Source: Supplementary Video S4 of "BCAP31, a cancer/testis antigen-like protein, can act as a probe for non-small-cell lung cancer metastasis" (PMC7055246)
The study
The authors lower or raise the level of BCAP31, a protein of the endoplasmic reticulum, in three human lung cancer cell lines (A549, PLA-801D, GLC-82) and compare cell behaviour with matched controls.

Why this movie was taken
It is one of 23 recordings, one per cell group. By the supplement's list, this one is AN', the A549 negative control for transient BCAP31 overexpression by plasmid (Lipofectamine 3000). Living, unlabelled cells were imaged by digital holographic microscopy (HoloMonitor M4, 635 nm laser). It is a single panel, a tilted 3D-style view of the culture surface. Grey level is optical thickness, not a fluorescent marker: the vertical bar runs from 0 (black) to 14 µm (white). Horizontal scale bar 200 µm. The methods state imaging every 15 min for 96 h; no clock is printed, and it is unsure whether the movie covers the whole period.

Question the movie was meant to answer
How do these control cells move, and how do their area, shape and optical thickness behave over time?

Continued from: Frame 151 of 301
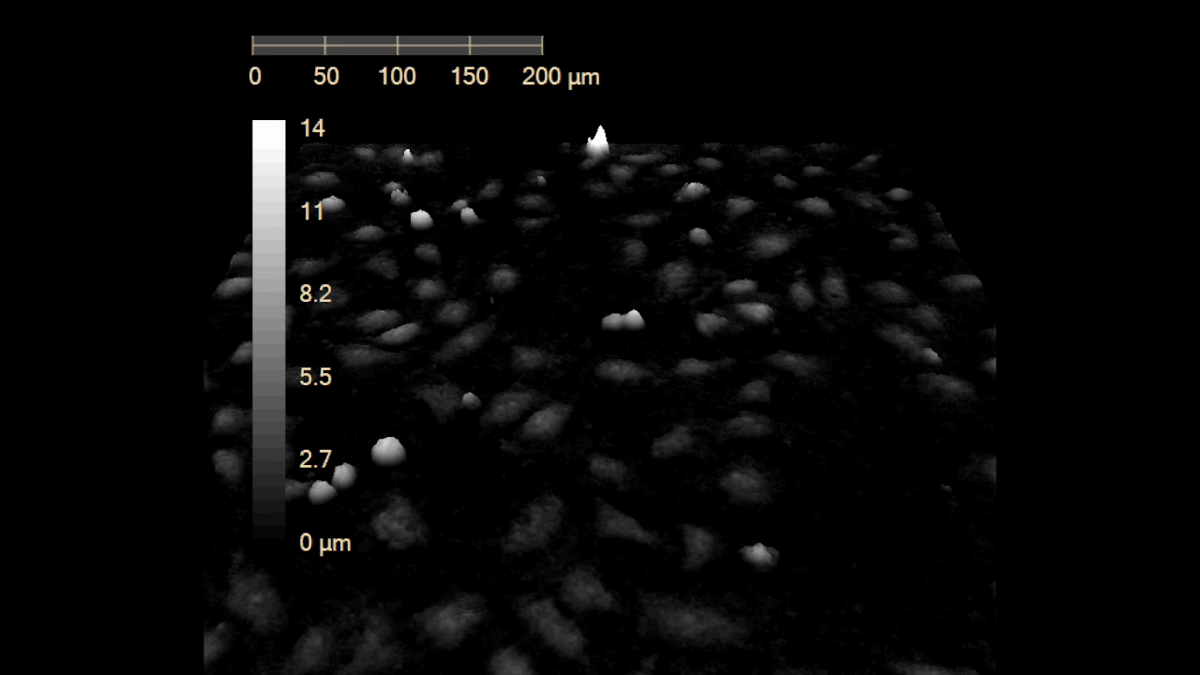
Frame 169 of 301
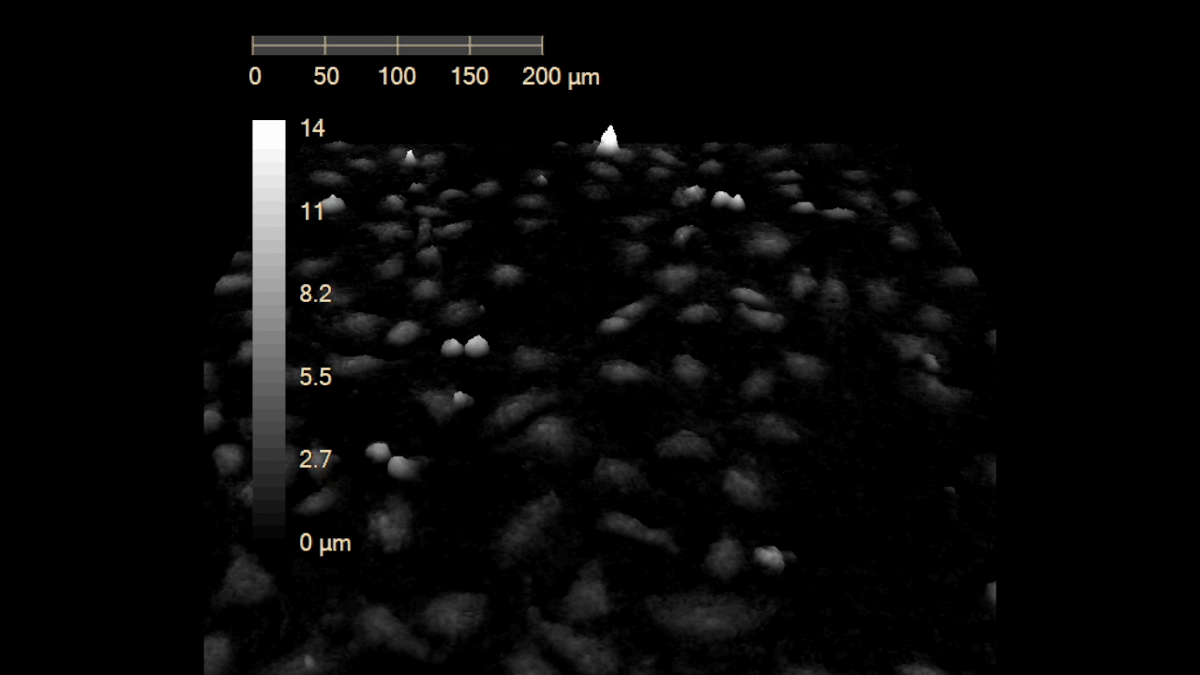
The local burst of division continues, and cells differ in how long they stay round. The dome beside the lower thickness bar was mitotic, as suspected: it stays single for about half the interval, then cleaves. Its daughters are still thick and now barely touch, and one is already extending a low margin. A spread, elongated cell farther back and to the right moves faster, going from flat to dome to two thick bodies in successive updates. Spindle assembly and chromosome alignment may simply take longer in some cells, although the coarse steps blur the comparison.

Two cells in the far right-hand field also round one after the other and divide. The first pair is already low and apart, while the second is still thick and touching. The far-left dome became two bodies that flattened.

The mid-field daughters flatten into elongated shapes while still in contact, so respreading does not require separation. The compact near-foreground cell becomes more lobed beside a spread neighbour without clearly dividing, so blebbing under stress remains plausible.

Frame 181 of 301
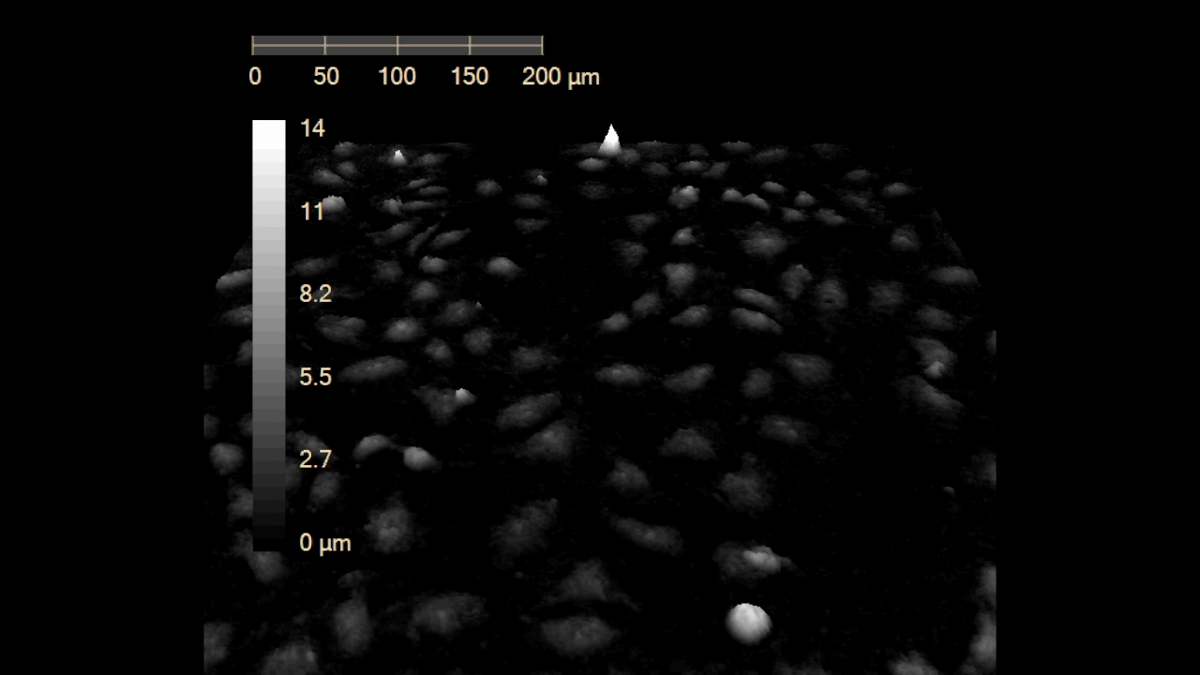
The broad, very flat cell in the near foreground has abruptly rounded, probably for mitosis: it stays spread through most of the interval, then a tall, smooth dome with a much smaller footprint stands at its place. Rounding within one update suggests rapid adhesion release and cortical actomyosin contraction, although detachment could look similar until it cleaves.

Earlier daughters are respreading. The thick mid-left pair flattens early and is now two low, separate cells, so their rebuilding is fast. The pair beside the lower thickness bar is slower: one draws out a curved margin while its sister stays more compact, and they move apart. The thick far-right pair has also lowered, supporting completed division there.

The compact, stressed-looking cell in the near foreground now overlaps its spread neighbour. It may be resting on that cell or pressed against it; the tilted view cannot separate these, and it still has not divided. The thick far-edge body persists.

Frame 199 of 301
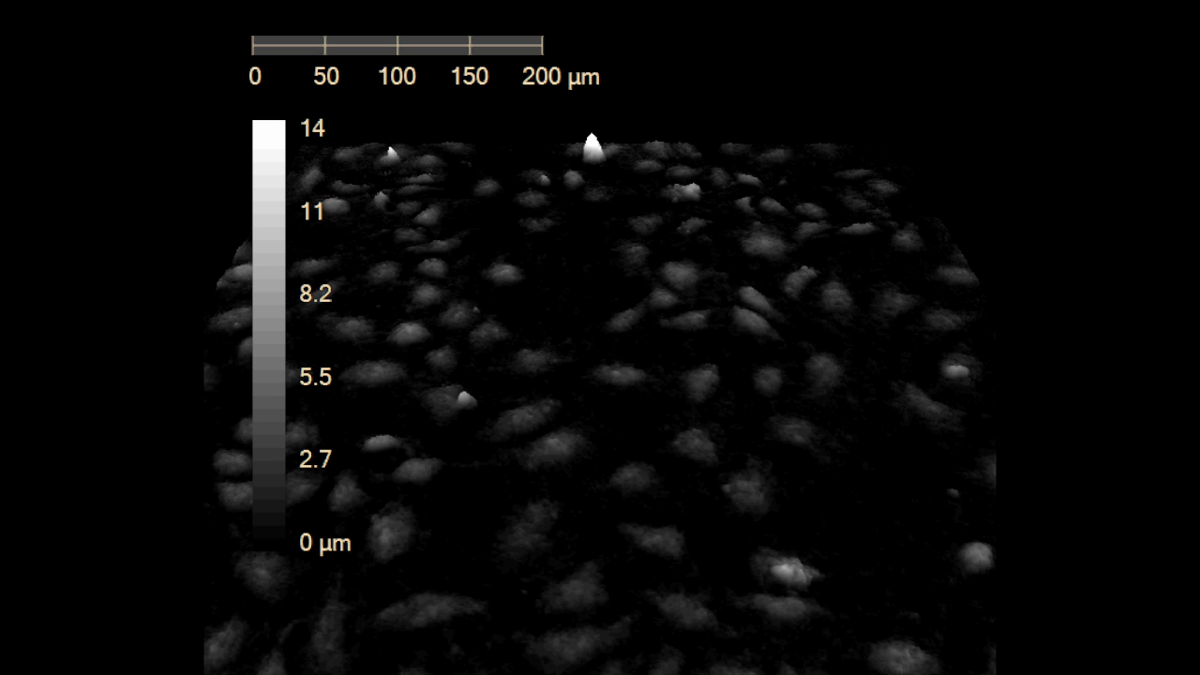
The abruptly rounded near-foreground cell was in mitosis, which rules out detachment: by the very next update the dome has cleaved into two thick bodies lying almost in contact, and two low, elongated cells then replace them. Rounding and cleavage thus each fit between successive updates. Its daughters flatten within about one update of their last thick state, so adhesions and actin protrusions probably recovered quickly; one already had a low margin while its sister was still a dome. Beside the lower thickness bar, one earlier daughter has flattened while its sister is lower but still keeps a compact, curved body, so their respreading remains uneven.

The compact, stressed-looking cell now lies more centrally over its spread neighbour, and both shift together. This favours attachment to that neighbour, perhaps resting on top or being taken in, though optical thickness cannot separate stacking from engulfment. A small thick body farther right similarly becomes more closely overlapped with a spread cell.

A cell at the right edge contracts into a compact dome and moves inward; mitotic entry is likely, but it has not cleaved. The thick far-edge body shifts again without flattening.

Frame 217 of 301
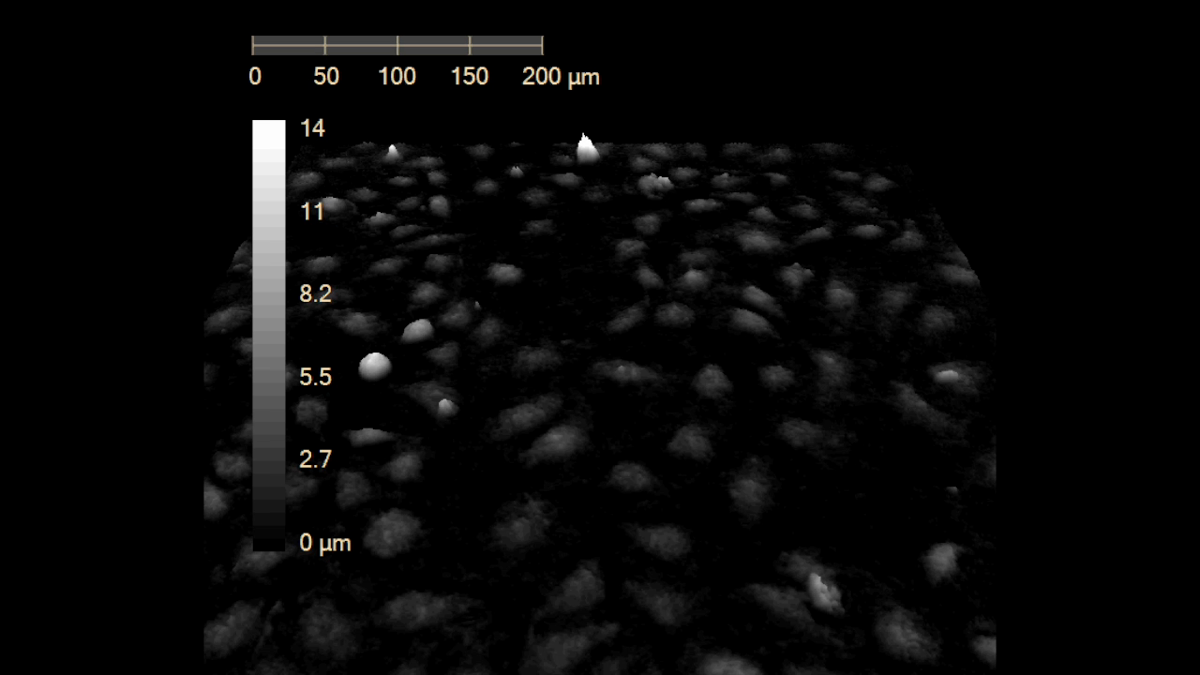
Mitosis continues in the mid-field, where a spread cell on the right rounds within one update and stays a tall dome for much of the interval. Two lower, separate bodies then replace it, probably its daughters, although cleavage itself falls between updates. On the left, a broad, flat cell rounds just as abruptly and stays single, while the cell behind it thickens more gradually into a compact dome. Both are probably entering mitosis, so the rate of rounding may vary between cells.

The right-edge cell, earlier suspected of mitotic entry, lowers, draws out and moves inward without visible cleavage. Transient retraction during migration now seems likelier.

The compact, stressed-looking cell slides from over its spread neighbour to that cell's margin and becomes elongated and jagged. Its exit argues against engulfment and favours loose contact, with blebbing or damage still possible. Two smaller thick bodies stay with spread cells, so attachment or uptake remains unresolved there.

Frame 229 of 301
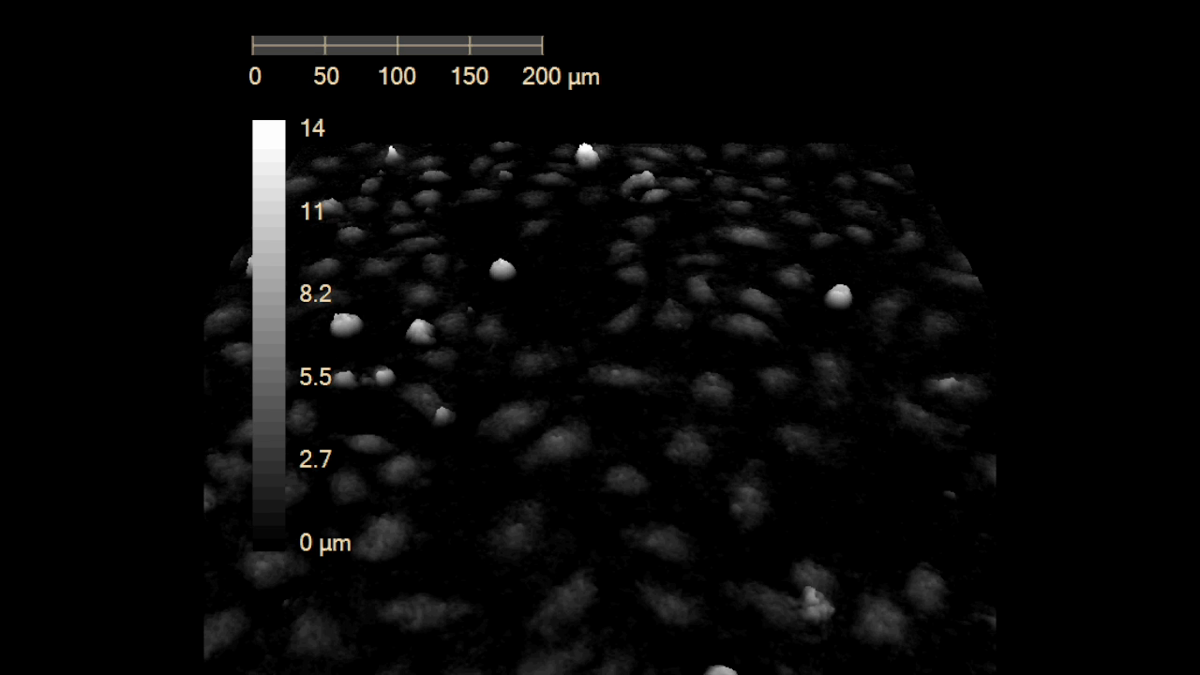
A cluster of left-side cells is in mitosis at overlapping stages, and the abruptly rounded cell there confirms its mitotic entry. It first stretches from a smooth dome into a broad, lobed body, as expected when the anaphase spindle elongates and the cortex follows. Two small, thick daughters then replace it, already apart, with a little low material between them that may be a remnant of the bridge or of retracted margin. The cell behind it finishes rounding, then turns uneven and peaked without clearly cleaving. A low neighbour rounds late, becoming a dome within one update.

Elsewhere, a mid-field cell and one on the right become compact domes early and remain single; the mid-field one grows taller still. A cell at the near edge also thickens. All are probably entering mitosis.

The stressed-looking cell becomes shorter and more compact beside its neighbour but still does not respread. In contrast, a nearby compact cell in the right foreground flattens and moves inward, consistent with renewed adhesion.

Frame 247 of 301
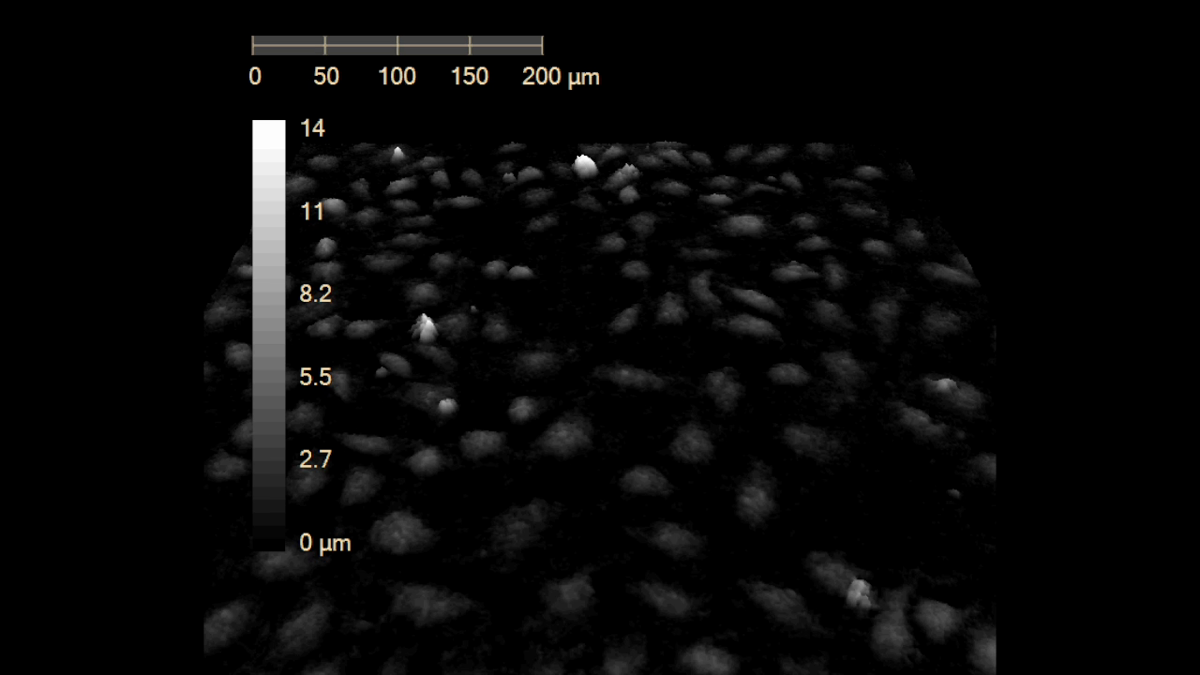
Several left-side and mid-field cells finish mitosis, and one left-central cell passes through every visible stage. It stays broad and flat at first, rounds abruptly into an oval dome, then cleaves into two touching spheres. These are now low, separate cells, consistent with rapid adhesion rebuilding. The mid-field and late-rounding left domes also split; the left daughters flatten sooner, while the mid-field pair lowers but stays close. The right-hand dome gives way to lower cells, probably after cleavage between updates.

The earlier left daughters spread too. One briefly tapers toward its sister, so a cytokinetic bridge or retracting margin could explain the material between them.

In contrast, the peaked left cell becomes lobed, then looks like two overlapping thick bodies, and is now tall and jagged. Delayed or faulty division and blebbing are both possible, and phase errors may exaggerate its peaks. The stressed-looking foreground cell moves outward with its spread neighbour, still attached or trapped but not respreading.

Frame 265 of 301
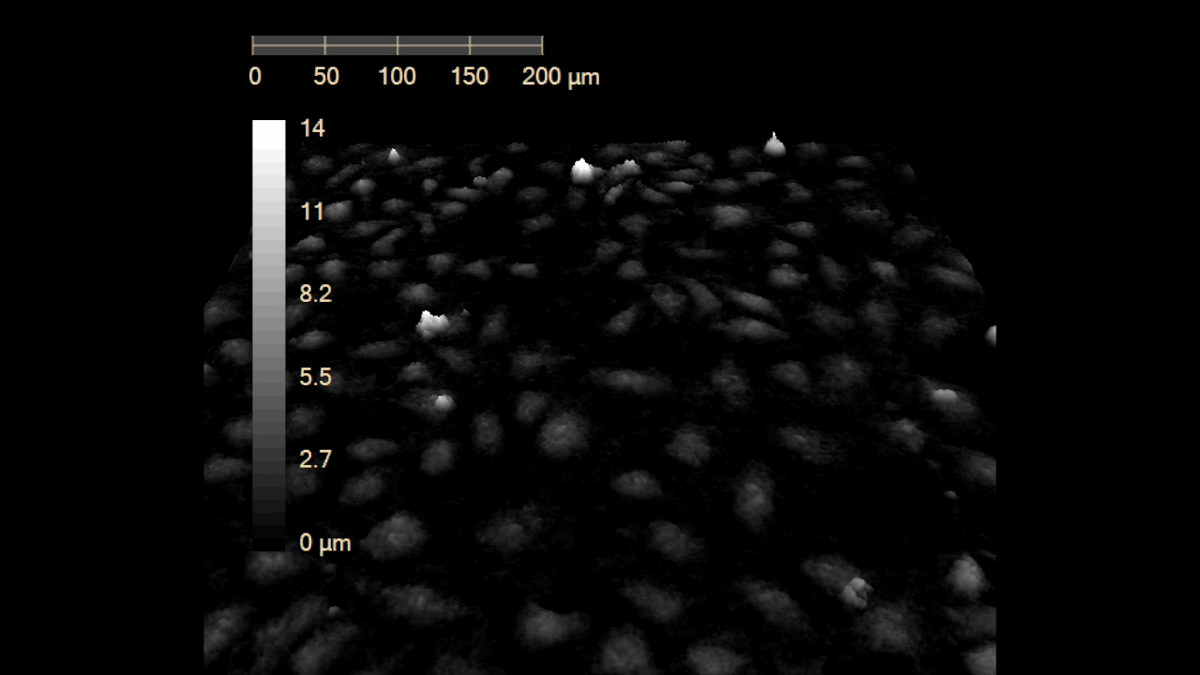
The peaked left-hand cell is failing to recover from its abnormal division. It widens from a single spike into an uneven cluster of thick lobes, which rearrange but never separate into two spreading daughters. A disrupted cortex with blebbing, probably from failed mitosis or early death, now fits better than simple delay, although phase errors may exaggerate the peaks. The stressed-looking foreground cell also ends as a knot of small rounded lobes, consistent with blebbing or fragmentation, yet remains beside its spread neighbour.

Most other cells are low and spread in a fuller field that now holds about 1.6 times as many cells as at the start, though much of the surface is still open. The recent mid-field daughters lower and move apart, while two left-central cells turn and elongate, showing that adhesions support movement again.

Fewer cells visibly complete division than in the last interval. A far-edge cell thickens modestly, then abruptly becomes a tall, peaked body, while thick bodies appear in the right foreground and at the right edge. Mitotic rounding is possible, but migration into view could explain the latter two.

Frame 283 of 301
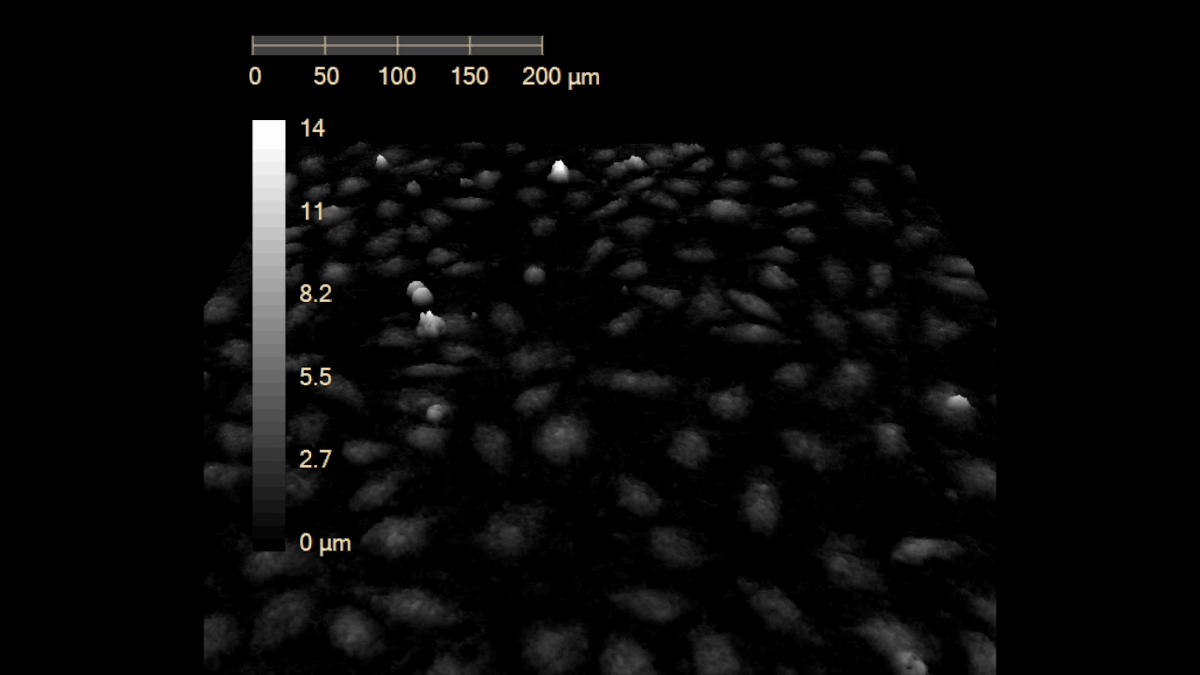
A left-central cell passes through mitosis directly behind the abnormal, peaked one. It stays low and spread at first, becomes a tall smooth dome within one update, and is now two touching thick bodies. Its cleavage suggests that local conditions still permit division, so the peaked cell's failure is probably its own. That cell's lobes draw into a narrower, still jagged clump without respreading, consistent with lasting cortical damage or death.

The right-foreground thick cell gradually flattens and elongates without dividing, favouring renewed adhesion over mitosis. The tall far-edge body disappears early, and another at the far-left edge rises steeply, then is gone; division between updates, detachment or drifting out would all fit.

The knotted foreground cell leaves its long-time neighbour and now overlaps another spread cell nearer the edge, which argues for loose attachment rather than engulfment. A mid-field cell briefly tapers, then becomes compact, perhaps through tail retraction or mitotic entry. Most others remain spread, with small shifts and turns.

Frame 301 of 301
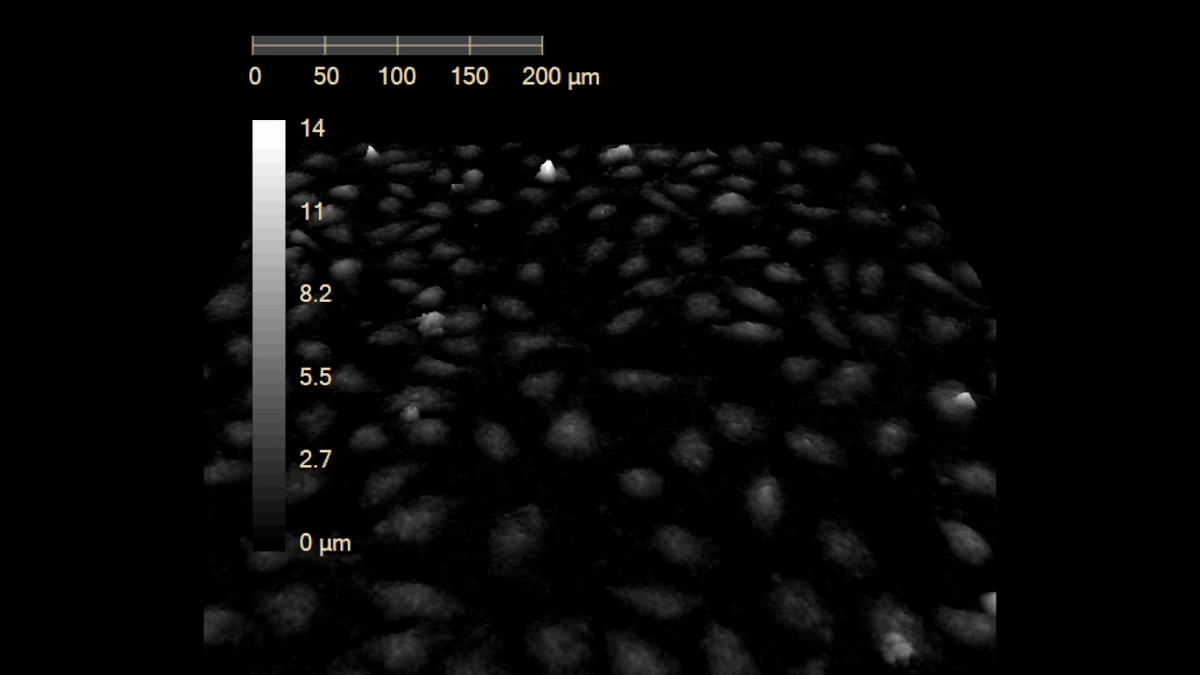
The left-central division finishes here, with the same uneven respreading as in earlier sisters: one daughter flattens into a low, drawn-out cell while the other stays domed for longer. Both are now low and still close together, so adhesion rebuilding started soon after cleavage, but at different rates.

The abnormal cell in front of them loses its tall peaks and becomes a lower, lobed, ragged clump. Loss of height without smooth, spreading margins fits continued blebbing or death better than recovery, though a late, partial reattachment is possible. The compact mid-field cell lowers without dividing, favouring transient retraction over mitotic entry.

The knotted foreground cell shifts inward with its new neighbour, so it remains attached or trapped. The thick far-edge body persists, its identity unresolved.

Most other cells are low, spread and still turning or crawling. These controls end with about 1.6 times as many cells as they began with, roughly two-thirds of a doubling, and with division followed by respreading far commoner than visible damage. The culture is fuller but still far from confluent. Without the treated group, transfection effects cannot be judged here.

